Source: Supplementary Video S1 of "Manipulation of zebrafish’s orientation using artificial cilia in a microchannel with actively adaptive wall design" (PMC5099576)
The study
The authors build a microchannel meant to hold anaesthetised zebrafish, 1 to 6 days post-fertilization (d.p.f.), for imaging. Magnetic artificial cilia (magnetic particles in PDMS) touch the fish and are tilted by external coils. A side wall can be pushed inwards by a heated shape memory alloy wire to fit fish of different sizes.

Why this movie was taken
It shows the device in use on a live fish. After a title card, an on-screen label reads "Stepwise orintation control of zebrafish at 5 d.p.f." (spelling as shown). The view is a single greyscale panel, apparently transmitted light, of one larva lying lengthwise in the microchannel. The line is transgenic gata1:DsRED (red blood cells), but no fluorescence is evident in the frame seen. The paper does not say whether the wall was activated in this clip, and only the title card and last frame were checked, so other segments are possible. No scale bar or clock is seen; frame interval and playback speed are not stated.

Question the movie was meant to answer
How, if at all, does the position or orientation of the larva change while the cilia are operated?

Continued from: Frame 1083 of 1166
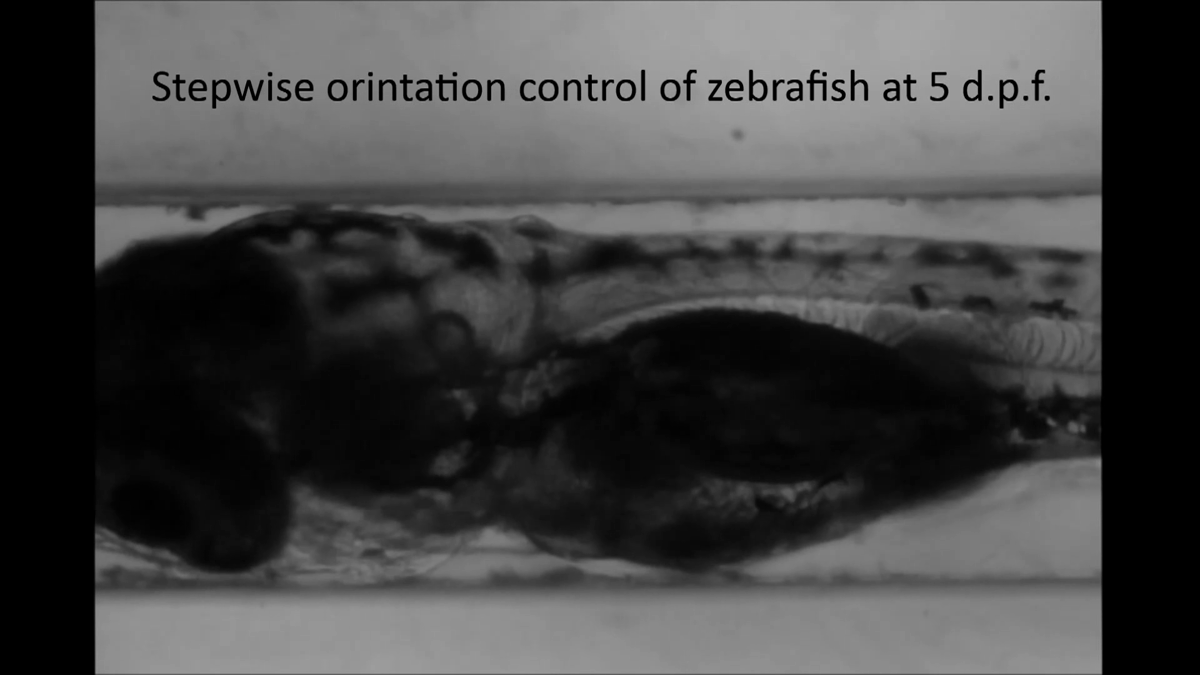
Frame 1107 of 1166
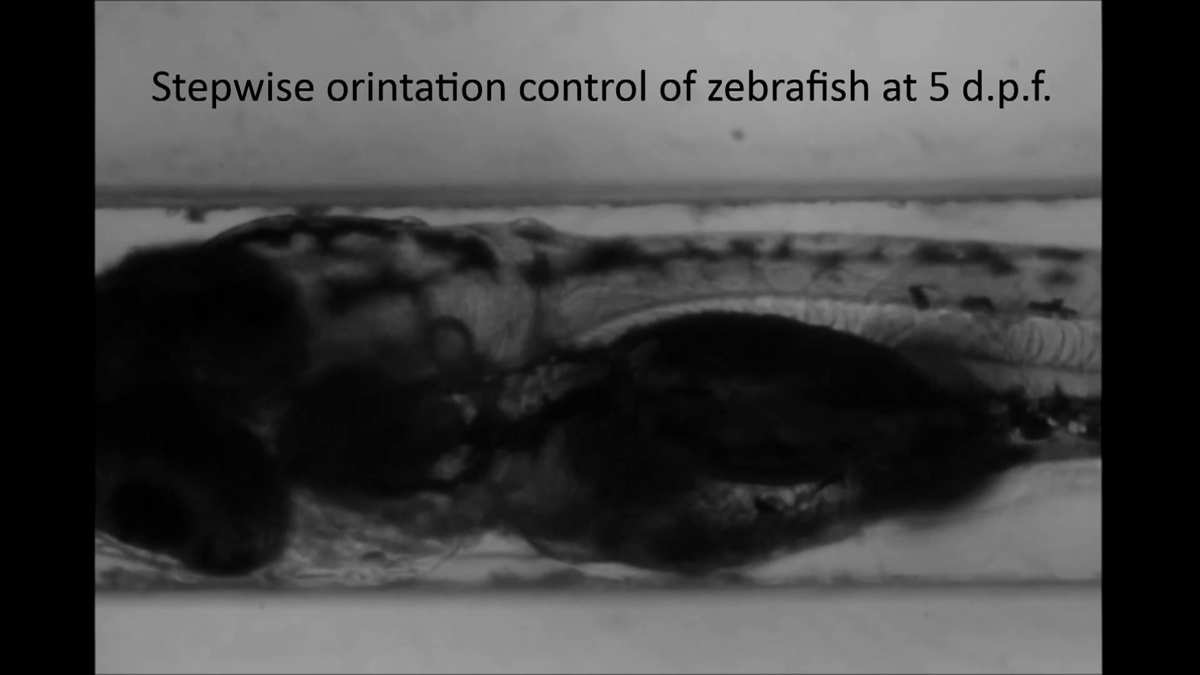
The larva is carried through two further small bellyward steps, and again its body follows only in part. The rounded shadow behind the swim bladder advances about 25 µm and now bulges past the belly margin near the vent, so it lies partly outside the body outline. That strengthens my view that it is a cilium beneath the fish, sliding relative to the tissue rather than carrying it along.

The head moves bellyward by roughly 6 to 9 µm. The channel walls shift about 4 µm the same way, so part of this is shared displacement, but about 5 µm remains at both the ear ring and the front dorsal margin. The notochord near the vent instead lags the walls by about 5 µm, so head and trunk are still parting slightly. That could be a small twist along the body or a slight swing of its axis within the channel. The swim bladder edge moves almost with the walls.

Slip over the mucus-coated skin, with confinement of the broad head and belly, probably limits the turn. Both steps appear abruptly between stills, so muscle action between them can be neither seen nor excluded.

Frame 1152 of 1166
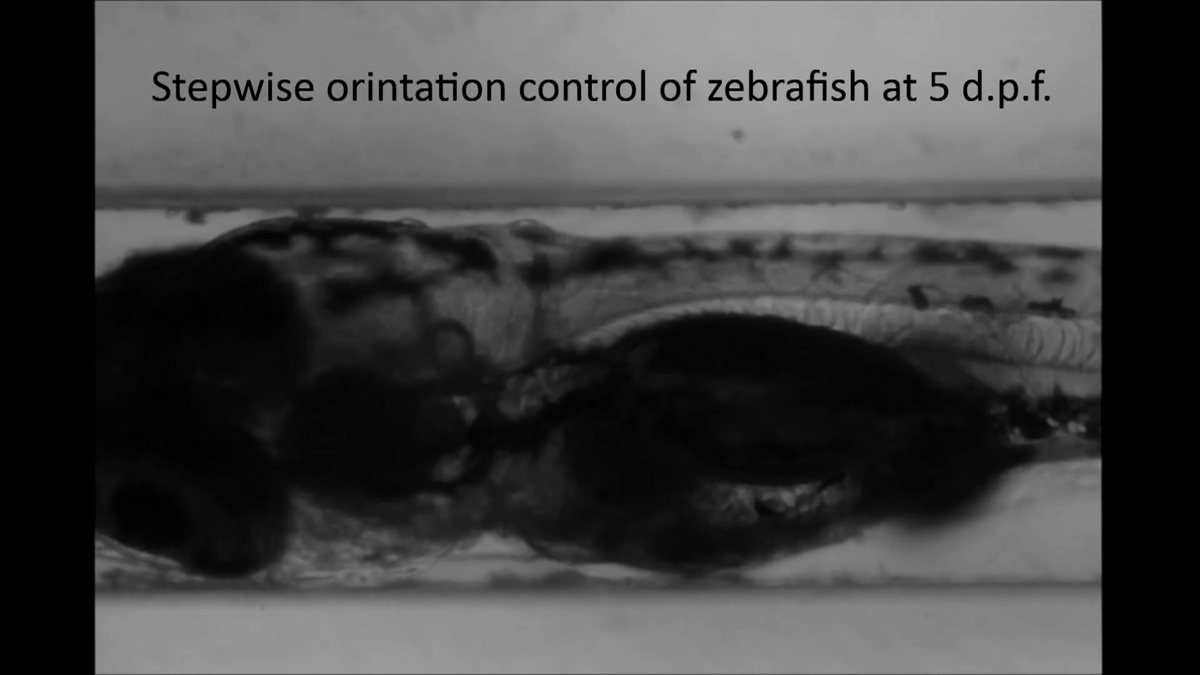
The cilia continue their bellyward stroke, and the larva lets most of it slip past. The shadow behind the swim bladder bulges roughly 13 µm farther beyond the belly margin near the vent, in two steps of which the first is much the larger. Meanwhile the nearby notochord and pigment cells barely move. Such relative motion strengthens the reading of a cilium sliding under mucus-coated skin, perhaps also shearing soft abdominal tissue.

The ear ring moves bellyward by about 4 µm, but the walls move about 2 µm too, leaving less than 2 µm for the head itself, close to the limit of what can be judged. The lower eye and swim bladder edge shift no more than this. The ring stays as distinct as before and the eyes show no rearrangement, so any added roll is very small. The steps are shrinking for both cilium and head, which suggests the stroke is nearing its end rather than that the body has newly lost its grip.

The larva therefore keeps the modest head turn built up over the earlier steps, with little convincing trunk rotation. These are again held stills, so neither a tail flick nor a heartbeat could be detected.

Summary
An anaesthetised zebrafish larva behaves as a soft, passive body, turned only as far as contact forces overcome slip, tissue give and confinement. The movie is a sequence of held stills without a clock, so it gives positions and their order, not speeds. Before the fish appears, the empty channel narrows from a labelled 600 to 520 µm (about 211–450), then the cilia tilt sideways to a labelled 54.8 degrees, their tips travelling about 90 µm (about 451–723). A paired still (725–934) shows a larva in a gap about 3% narrower with the moving wall than without, in a somewhat different posture. From 935 the 5 d.p.f. larva lies with its trunk nearly side-on, its head held obliquely and its eyes apart.

Ten steps follow. By 1062, after five of them, the cilia, seen as shadows beneath the body, have swept bellyward and a ring in the ear region has shifted about 19 µm relative to the walls; by the end it has shifted about 29 µm. The dorsal head margin above it moves only about 7 µm, so the head probably rolls. The trunk barely follows, and one cilium slides past the belly margin near the vent.

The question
Yes for the head, but only slightly: it shifts bellyward and probably rolls a little toward true side view, while the trunk keeps nearly the same orientation. Frames 936 and 1152 show this best: the front of the head leaves the dorsal wall by about 40 µm relative to the walls, and the ear ring moves inside a nearly fixed outline. The fish clip has eleven states, as does the empty-channel tilt series. If they correspond, the head takes up roughly a third of each cilium step, and its steps shrink as the cilia's do. The response is therefore stepwise and graded, with no large rotation.

The walls shift about 15 µm too, and cilium shadows moving off tissue mimic rotation. A turn of several degrees is my guess; without depth information it cannot be measured. The apparent pauses are repeated images, so they do not show that the posture holds by itself. Without a return stroke or a no-cilia control, reversibility and cause remain unproven.

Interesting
1. The head turns more than the trunk. Relative to the walls the ear ring moves about 29 µm bellyward, whereas the notochord near the vent moves about 9 µm the other way. The body may twist behind the head, swing slightly within the channel, or be gripped better at the head. Confident of the difference, unsure of the cause. Tracking both eyes, otoliths and notochord in 3D during repeated strokes would test it.

2. The swim bladder's dorsal edge shifts bellyward by roughly 19 µm, but about 15 µm of that is shared with the walls. The trunk's dorsal pigment lags, so the two part by roughly 15 µm and more notochord is exposed. The organs may be sliding or deforming, or a slight trunk roll may be changing the projection. Low confidence. Light-sheet imaging of labelled gut, swim bladder and notochord would separate these.

3. Heart function during handling is untested here, because every view of the fish is a repeated still that could not show a beat, a tail flick or blood flow. High-speed imaging of gata1:DsRED red cells before, during and after wall closure and cilia strokes would measure heart rate and trunk flow.

